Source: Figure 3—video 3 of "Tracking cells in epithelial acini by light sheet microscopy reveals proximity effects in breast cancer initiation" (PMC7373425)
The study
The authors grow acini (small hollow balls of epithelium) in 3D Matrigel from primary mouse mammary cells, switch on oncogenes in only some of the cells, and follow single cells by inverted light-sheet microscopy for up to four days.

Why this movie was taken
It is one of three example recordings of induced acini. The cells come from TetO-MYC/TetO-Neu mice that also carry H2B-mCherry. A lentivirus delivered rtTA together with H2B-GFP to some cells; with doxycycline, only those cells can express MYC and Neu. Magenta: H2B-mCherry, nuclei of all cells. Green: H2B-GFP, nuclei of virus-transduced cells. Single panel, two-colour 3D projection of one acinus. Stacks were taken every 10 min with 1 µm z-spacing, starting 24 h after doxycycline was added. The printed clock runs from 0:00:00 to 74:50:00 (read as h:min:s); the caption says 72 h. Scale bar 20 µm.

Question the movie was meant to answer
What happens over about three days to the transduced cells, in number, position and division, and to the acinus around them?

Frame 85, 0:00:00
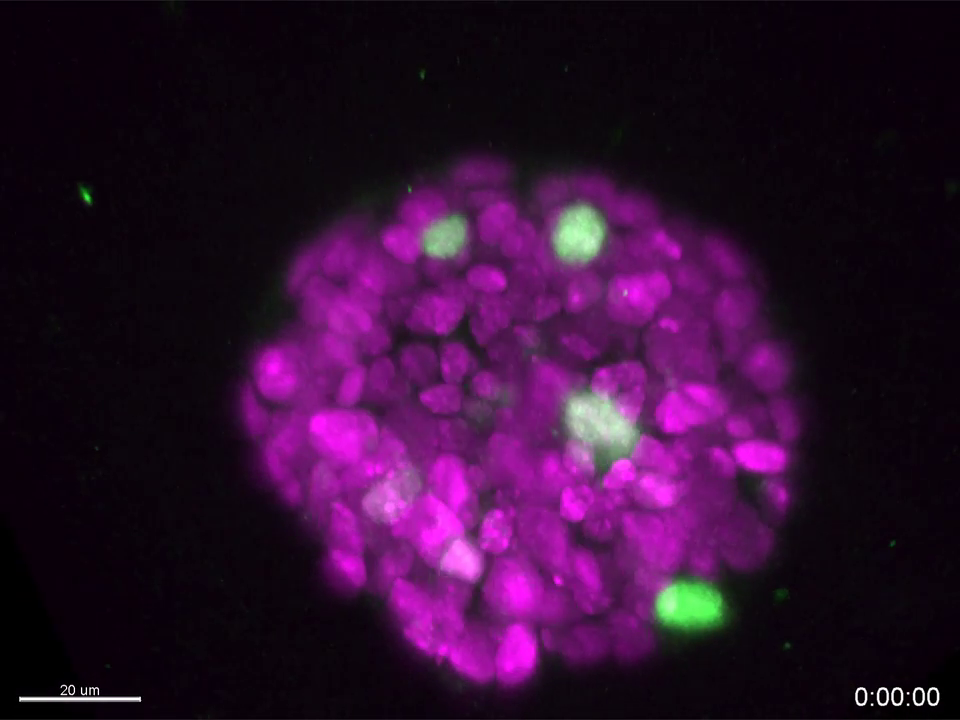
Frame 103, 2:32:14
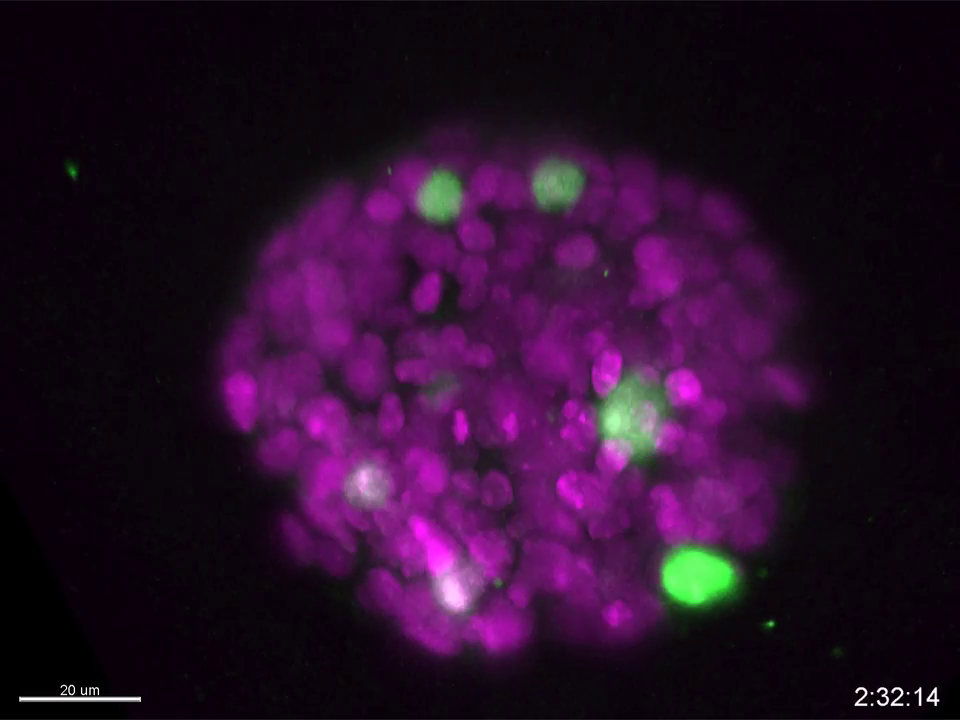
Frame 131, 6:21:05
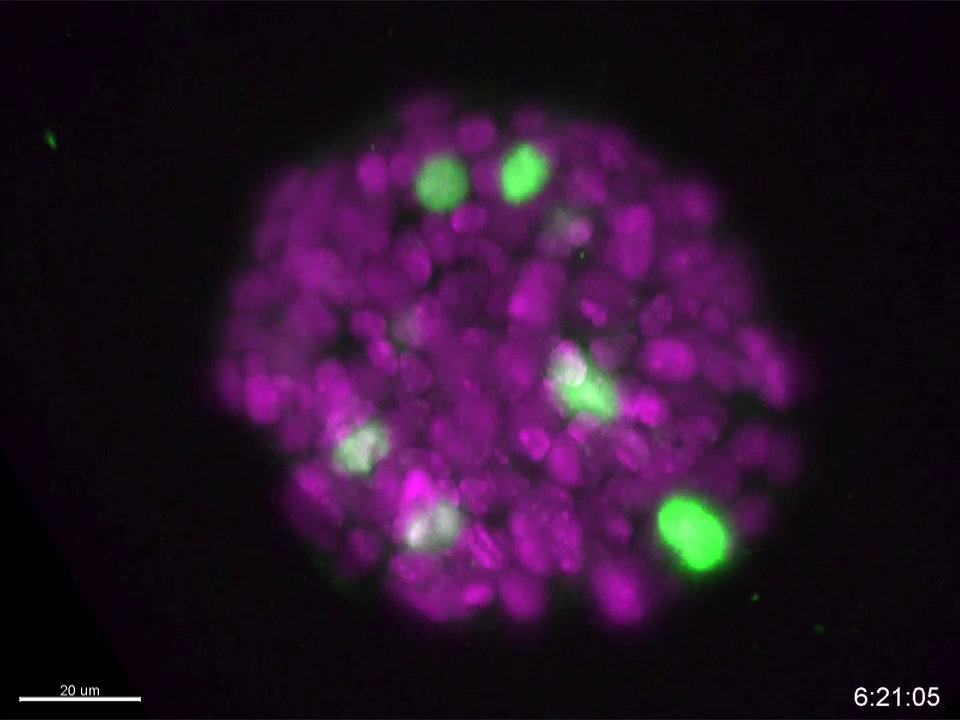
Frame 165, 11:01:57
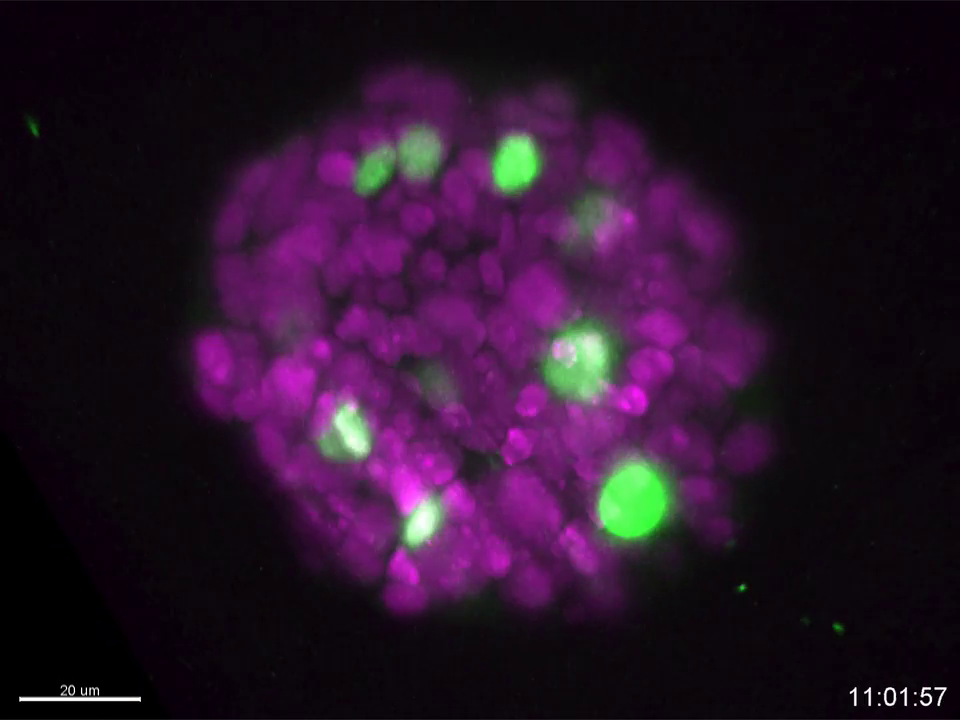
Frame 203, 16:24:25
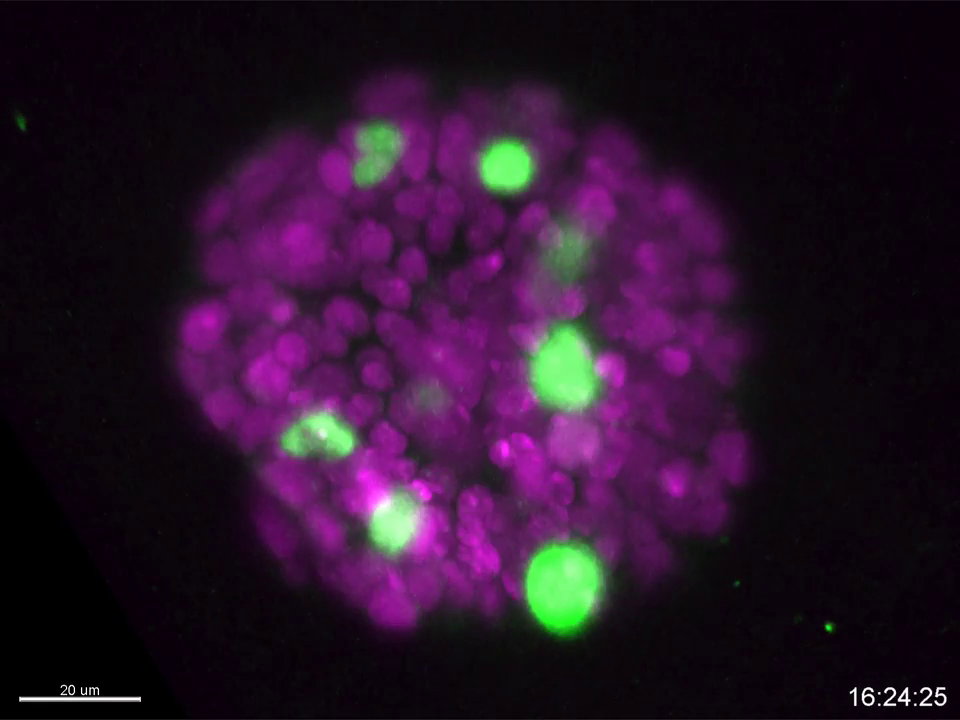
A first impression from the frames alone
A nucleus enlarges for over a day without dividing. Seen: the outline grows from about 12 by 9 µm to about 16 by 17 µm by 34 h, then fluctuates without further sustained growth and without a mitotic figure. Established knowledge: MYC promotes growth and cell-cycle entry. Inference: repeated DNA replication without mitosis, G2 arrest with growth, or oncogene-induced senescence (enlarged, viable, non-dividing) could all fit, as could flattening on the matrix or halo from rising GFP. Growth that stops makes an arrested state worth testing.

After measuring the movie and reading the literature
One marked nucleus enlarges and is not seen dividing
In one ball of mouse breast cells, one isolated cell able to switch on cancer genes shows a nucleus whose outline area rises more than twofold over about 33 hours, then shrinks somewhat, with no division seen over three days; why it grows, and whether it copies its DNA, was not tested.

What cannot be settled comes first: no DNA, cell-cycle or senescence marker exists for this cell, and its depth is visible only at time 0. The cause of enlargement is therefore untested.

What is seen concerns 1 of 6 starting transduced cells in one acinus. This cell sits alone at the margin and carries rtTA with H2B-GFP, so it can express MYC and Neu; that it does was not stained. Its green outline grows from 9.6 to 17.8 um equivalent diameter by about 33 h. Because the green display is clipped and spreads as the label brightens, I used the weaker mCherry edge where the nucleus faces dark gel. It too moves outward to frame 339 (rho 0.93). Corrected diameter goes from 9.1 um to 16.3 um near the peak and 13.9 um afterwards, an area gain of 2.4-fold late and about 3.2-fold at peak.

Viewing angle was tested with the rotation at time 0. Seen from every side, the nucleus then measured 7.0-10.8 um; 130 of 130 late corrected measurements are larger. Flattening at constant volume remains possible.

Three results go against the reading. After the peak the nucleus does not simply hold its size: corrected diameter declines (rho -0.48). In Figure 3b the cell is only about 10 um across at 96 h, read by eye. And mCherry lobes inside the outline, at 15.5-16 h and around 33 h, could be two nuclei or unmarked neighbours in projection. The authors' own segmentation check lists false merges in crowded regions.

No division was found: one object in 271 of 271 kept frames, while the same measure registers another nucleus becoming a doublet. A failed division is not excluded.

mCherry brightness does not fall as area rises, weakly favouring added chromatin over thinning. Growth without mitosis is my best explanation, at about 0.5; arrest, endoreplication, senescence and hypertrophy cannot be told apart.

The paper classes this cell as non-proliferative and pictures it small, then large, in Figures 3b and 4c, but I found no comment on nuclear size. Figure 4 supplement 2b shows 2 of 4 cells undivided with surfaces that look larger, a lead only. The other movies give 0 of 2 matches by eye. Mammary endoreplication is known in lactation (PMC11021458, opened). What remains new is one time course, worth measuring in 3D across the 150 tracked cells.

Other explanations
1. Halo from rising GFP: contributes, especially between frames 85 and 110, but the mCherry edge also moves outward (rho 0.93 to frame 339). Sole cause: 0.07.
2. Flattening or reshaping at constant volume: orientation at time 0 is excluded as sole cause, but depth is never seen later and the late decline suggests shape changes. Two display views both show growth by 60 h or at the end. Main cause: 0.25.
3. Two nuclei within one outline (failed division, or a close neighbour): mCherry lobes at frames 193-199 and 311-345 fit it, and part of the 33 h peak may be overlap; unmarked nuclei above or below give the same picture. Figure 4c draws one smooth, though bright, body beside a clearly bilobed neighbour. 0.15.
4. Missed division with lost daughter: no second GFP object in the sampled frames. 0.05.
5. Swelling before death: persists 40 h after the peak without fragmentation. 0.03.
Senescence is a form of the best explanation, with no marker.

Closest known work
Nearest opened paper besides the source: PMC11021458 (opened, selected passages): mouse mammary alveolar cells, HC11 cells and mammary organoids reach 4C and above through endoreplication, measured by DNA content. Same tissue and growth without mitosis; differs in trigger (lactation and DNA damage, not MYC/Neu), and I saw no single-cell film in the passages read. PMC7373425 (source, opened): same cell shown and called non-proliferative. Abstracts only, not opened: PMC4844753, larger binucleate mammary cells at lactation; PMC6703715, Myc sufficient for endocycles in fly epithelium; PMC2673584, Myc enhances paclitaxel-induced endoreduplication; PMC5755723, 14-3-3gamma and polyploidy. Left as new: only the measured time course of one isolated oncogene-competent nucleus; polyploidy is not shown here.

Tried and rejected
Peak-relative GFP boundary: not possible, clipped. Fixed thresholds 100, 150, 200: all grow, all brightness-dependent. mCherry edge: no valid rays at frames 171-192 and noisy elsewhere. My first estimate that halo makes a third to a half of the gain is withdrawn: it depends on the baseline. Completed division at 193-209: rejected. Magnification: projected acinus area rises only 14%. Comparison with other transduced nuclei: one (pale B) rises from 1850 to 4390 px and the top-right one from 2283 to 3161 px at fixed GFP>100, but they brighten too and were not halo-corrected, so they are not counted as repeats. DNA content: cannot be obtained from the film. One paper searched had no match.

